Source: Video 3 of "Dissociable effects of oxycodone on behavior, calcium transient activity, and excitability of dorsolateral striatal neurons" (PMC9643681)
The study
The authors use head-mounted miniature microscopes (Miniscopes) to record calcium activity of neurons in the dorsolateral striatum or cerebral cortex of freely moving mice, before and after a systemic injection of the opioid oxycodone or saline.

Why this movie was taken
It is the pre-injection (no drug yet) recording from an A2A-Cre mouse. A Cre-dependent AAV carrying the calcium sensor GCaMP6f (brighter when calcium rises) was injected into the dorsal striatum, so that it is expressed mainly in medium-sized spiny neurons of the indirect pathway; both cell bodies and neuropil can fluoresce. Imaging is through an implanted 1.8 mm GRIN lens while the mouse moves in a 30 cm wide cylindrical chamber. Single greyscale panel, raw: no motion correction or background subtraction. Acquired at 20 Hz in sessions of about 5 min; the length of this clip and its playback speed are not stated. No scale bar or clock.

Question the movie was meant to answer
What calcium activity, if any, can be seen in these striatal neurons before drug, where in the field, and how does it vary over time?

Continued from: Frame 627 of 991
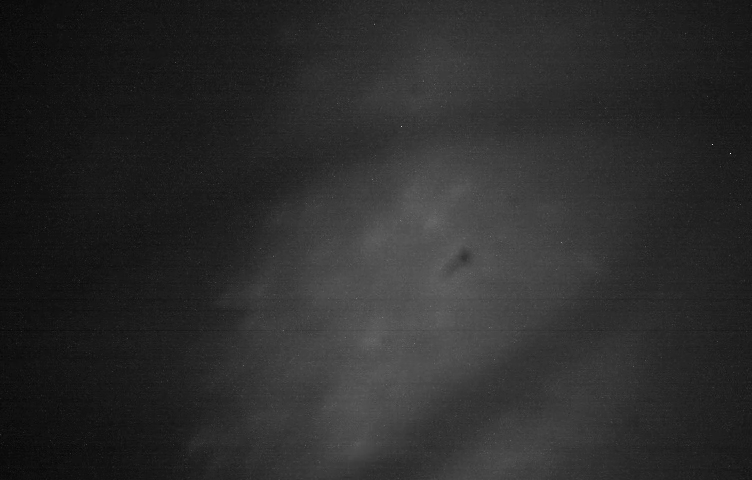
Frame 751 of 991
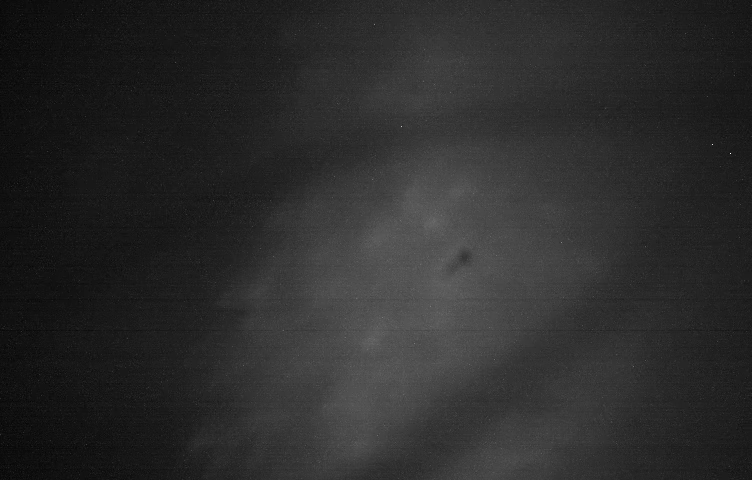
The indirect-pathway population stays in its long lull, interrupted by a strong burst from one spiny neuron and later a weak one from another. The soma-sized cell at the top of the upper cluster, faint at frame 627, rises from about 637 and is bright by 645, with a soft halo that could be its dendrites or scattered light. If every 20 Hz frame is kept, it rises within about 0.4 s, loses half its GCaMP6f signal in about 0.8 s and is near its starting level by about 700, consistent with several spikes followed by calcium removal. It is the cell that flared near frame 391, so it belongs to the recurring pool.

The neighbouring compact cell and the lower patch barely change, which argues against refocusing and suggests strong input converging on this neuron without enough shared drive to recruit the others.

The cell just right of the upper cluster, active near 105 and 153, then gives a smaller transient, from about 709 to a peak near 713, and has nearly faded now. Its peak is roughly a fifth as bright, as a few spikes or weaker input would produce, and it too rises alone.

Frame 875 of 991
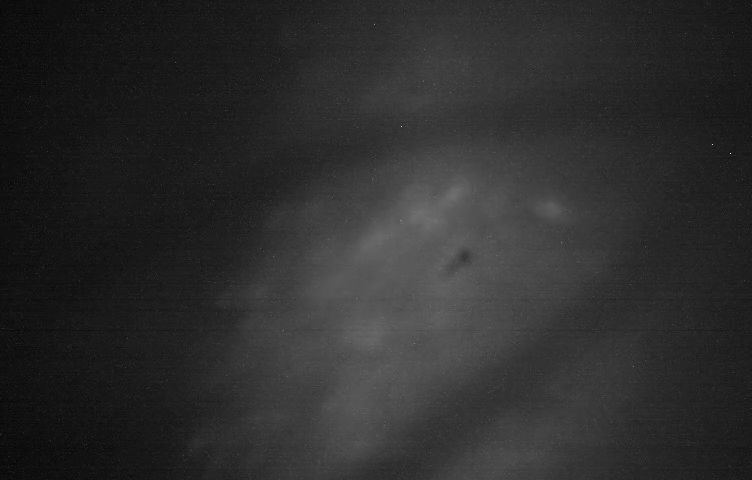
The indirect-pathway population ends its long lull with a broad, shared recruitment. From frame 751 until about 853 no cell clearly leaves rest, so the lull has lasted about 17 s since frame 503, if every 20 Hz frame is kept, with only three single-source transients. Then a small source above the dark spot brightens near 855 and the cell just right of the upper cluster follows by about 865. From 871 GCaMP6f climbs steeply in the soma-sized cell well to the right, which fired near 175, and it rises in the cluster and along a streak running down to the cell left of the cluster. The neighbour beside the lower patch's core lights up too, making that patch look broader, and diffuse glow rises between these sites, probably as neuropil calcium climbs.

These onsets build over about 1 s. A strong volley of cortical and thalamic input, perhaps at movement onset, would depolarise many spiny neurons together, with the streak reflecting overlapping dendrites. In other mice, coordinated activity among nearby spiny neurons rises briefly when movement starts but is also high at rest (PMC12844889), so the volley alone does not tell us what the mouse is doing. The tissue does not shift sideways; separate decays would help exclude an axial shift.

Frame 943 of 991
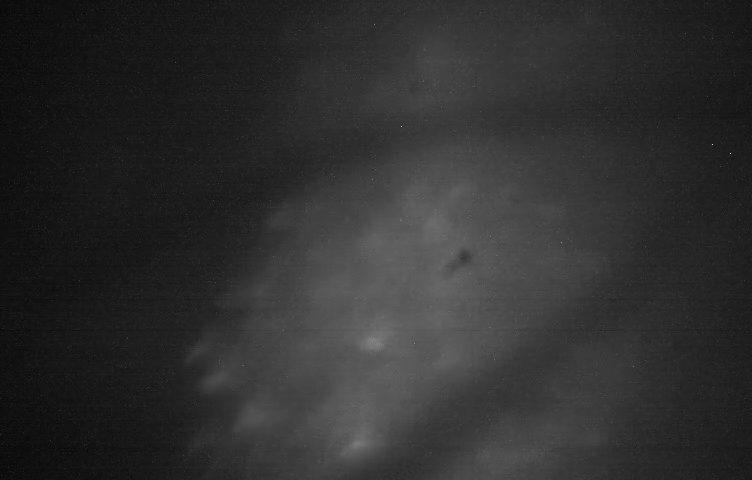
The broad recruitment breaks up into a relay in which separate indirect-pathway sources rise and fall on their own schedules over about 3.4 s, if every 20 Hz frame is kept. The streak and its glow ease by frame 886. GCaMP6f in the far-right cell peaks near 881, has lost half its signal by about 899 and is down to roughly a quarter by 909. The right-margin cell level with the dark spot, active before near 45 and 293, gives two transients, near 883 and a larger one near 907, and is faint by 932. A cell at the upper left edge rises weakly from 883, flares near 901 and is faint now, while the spot's lower-left flank lifts slightly near 909. These separate decays are what I asked for at frame 875, so calcium is the better explanation, with axial shift at most a minor contribution.

From about 925 a second group rises: lower left-edge patches, including the one that fired near 125, the tissue and source at the lower end, probably the cell active at 565, and weakly a cell beyond the lower band. The core of the lower patch flares compactly near 941, and another left-edge patch joins. Probably, a new excitatory volley reached a different ensemble, including cells from the recurring pool.

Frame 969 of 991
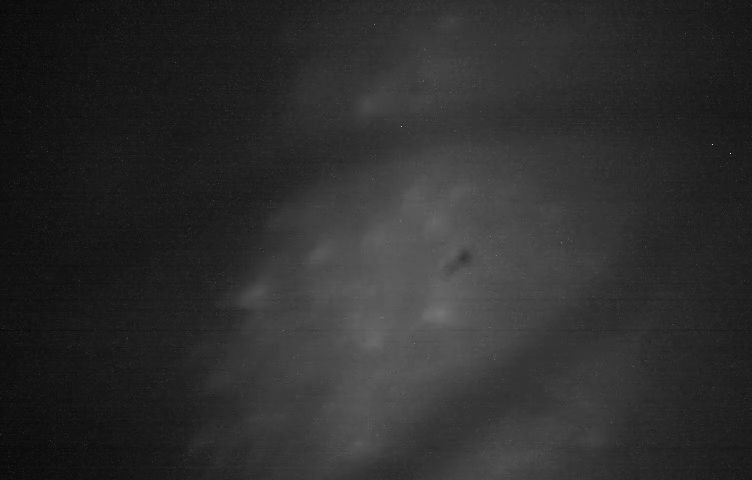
The indirect-pathway population hands activity from one ensemble to the next within about 1.3 s, if every 20 Hz frame is kept. The lower left-edge patches lose about half their GCaMP6f by frame 953. Around 945 to 949 the lower patch seems to grow a halo because the neighbour beside its core becomes active while the core is already fading; a source above the dark spot peaks at the same time, and the diffuse glow is at its highest since the lull, about 14 percent above it, probably from shared neuropil calcium. At about 953, a patch beside the lower band brightens strongly and the cell left of the cluster weakly, and both are softer by 961.

A third group follows. The left-central cell, which fired near 45 and 415, is bright by 961 and already weakening at 965, as a left-edge source and a patch below the dark spot become brightest and a patch appears beyond the upper band. These opposite changes favour separate bursts over refocusing.

The patch below the spot lies slightly nearer to it than the recurring cell active at 53, 331 and 461, which barely changes, so it is probably a close neighbour. Probably, cortical and thalamic input keeps shifting across partly overlapping ensembles, with strong, brief drive to each, so the lull has given way to a sustained active period.

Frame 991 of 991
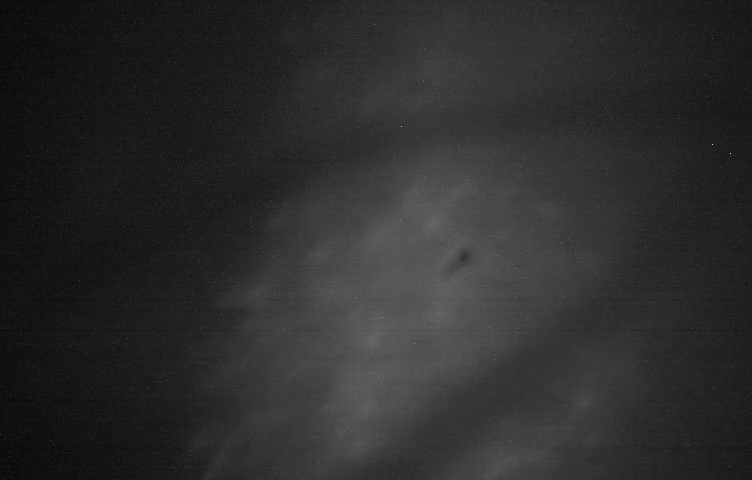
The third ensemble of indirect-pathway neurons recovers while activity moves to tissue around the lower dark band. GCaMP6f in the left-central cell and left-edge source fades by frame 976, followed by the patch beyond the upper band and the patch below the dark spot by about 981. Meanwhile, a compact cell beyond the lower band lifts at 973, peaks near 977 and fades slowly, still visible at the end. A patch at the lower margin and the lower central glow rise with it, probably cells and neuropil sharing excitatory input. A thin streak at the lower left edge, clear from 984, lies where one brightened near 105, so it is probably a process of a recurring neuron. The lower patch broadens slightly as the neighbour beside its core lifts, then returns to its core.

Before drug, then, this population is sparsely active: brief bursts in small, shifting, partly recurring ensembles, separated by lulls, over a dim resting glow. Movement-related cortical and thalamic drive is a plausible cause, but no behaviour is shown to test it. The field barely moves sideways, so only the weakest events remain uncertain.

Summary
Indirect-pathway spiny neurons rest at a hyperpolarised potential and fire only when enough cortical and thalamic glutamate converges on them. Calcium then enters, GCaMP6f brightens, and clearance dims it over about a second or more. If every 20 Hz frame is kept, the clip lasts about 50 s.

The population begins near rest (frame 1). Up to about 25 s (frame 503), small groups burst in turn: a weak shared rise near 27, scattered cells near 45, left-edge tissue at 125, a wider volley peaking near 187, and three bouts near 331, 371 to 391 and 415. Their onsets are fast, about 0.3 to 0.5 s, and their decays slower.

A lull of about 17 s follows (503 to 853), broken by two strong single-source bursts near 565 and 645 and a weak one near 713. Broad recruitment near 875 then passes between ensembles until the end, when a compact cell beyond the lower band is still fading. Input and movement were not measured, so their role is inferred.

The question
The movie answers the question for visible, larger events. Before drug, brief local calcium transients occur in soma-sized patches, with diffuse rises of about 4 to 14 percent that are probably neuropil. They lie mainly in the tissue between the two dark bands: the upper cluster, around the dark spot, the lower patch and the left edge. Fewer appear beyond the bands. Roughly 50 places flare at least once, many several times; the left-edge cell and the two sides of the dark spot recur most. Local brightenings come at about four per second before the lull, only three in the whole lull, and about six per second afterwards.

The best evidence is rise and fall in place while neighbours stay steady: frames 321 to 360, 441 to 497, 559 to 627, 635 to 700 and 871 to 943. Tissue landmarks stay within about one to two pixels and the dark spot within one, so sideways motion explains little. Small steps near 123, 263, 413 and 499 also lift the dark corners, so part of the diffuse brightening there is not calcium. Axial focus changes cannot be fully excluded. Counts are of bright places, not proven cells, and behavioural links cannot be read.

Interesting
First, the population alternates between active periods and one long lull. This could follow movement or arousal, with dopamine and adenosine adjusting excitability. I am confident of the lull, but not of its cause: elsewhere, co-activity of nearby spiny neurons is high at rest and also rises briefly at movement onset (PMC12844889), and indirect-pathway cells can encode a behaviour by falling silent (PMC10435545). Synchronised behaviour video, head acceleration and a dopamine sensor over many sessions would test it.

Second, single sources burst strongly during the lull (565, 645). Strong input could converge on one neuron, or its excitability could be higher than its neighbours'. I am confident of the transients, less so that each is one cell. The second source also fired near 391, but not at 175 or 875, when a different cell farther right did. Motion-corrected source extraction, then two-photon imaging or slice recording of input strength, would help.

Third, neighbouring sources fire independently. The lower patch holds a core that flares at 249, 327, 453 and 941, and a separate source beside it that flares at 183, 875 and 946; the two sides of the dark spot likewise rise at different times, apart from a joint rise near 213. Two adjacent cells, or a cell and another cell's dendrites, would explain this, so shared input does not force neighbours to fire together. I am fairly confident that the sources are distinct and unsure what each one is. Sparse labelling with a calcium-insensitive red marker would identify them, and also reveal focus changes.

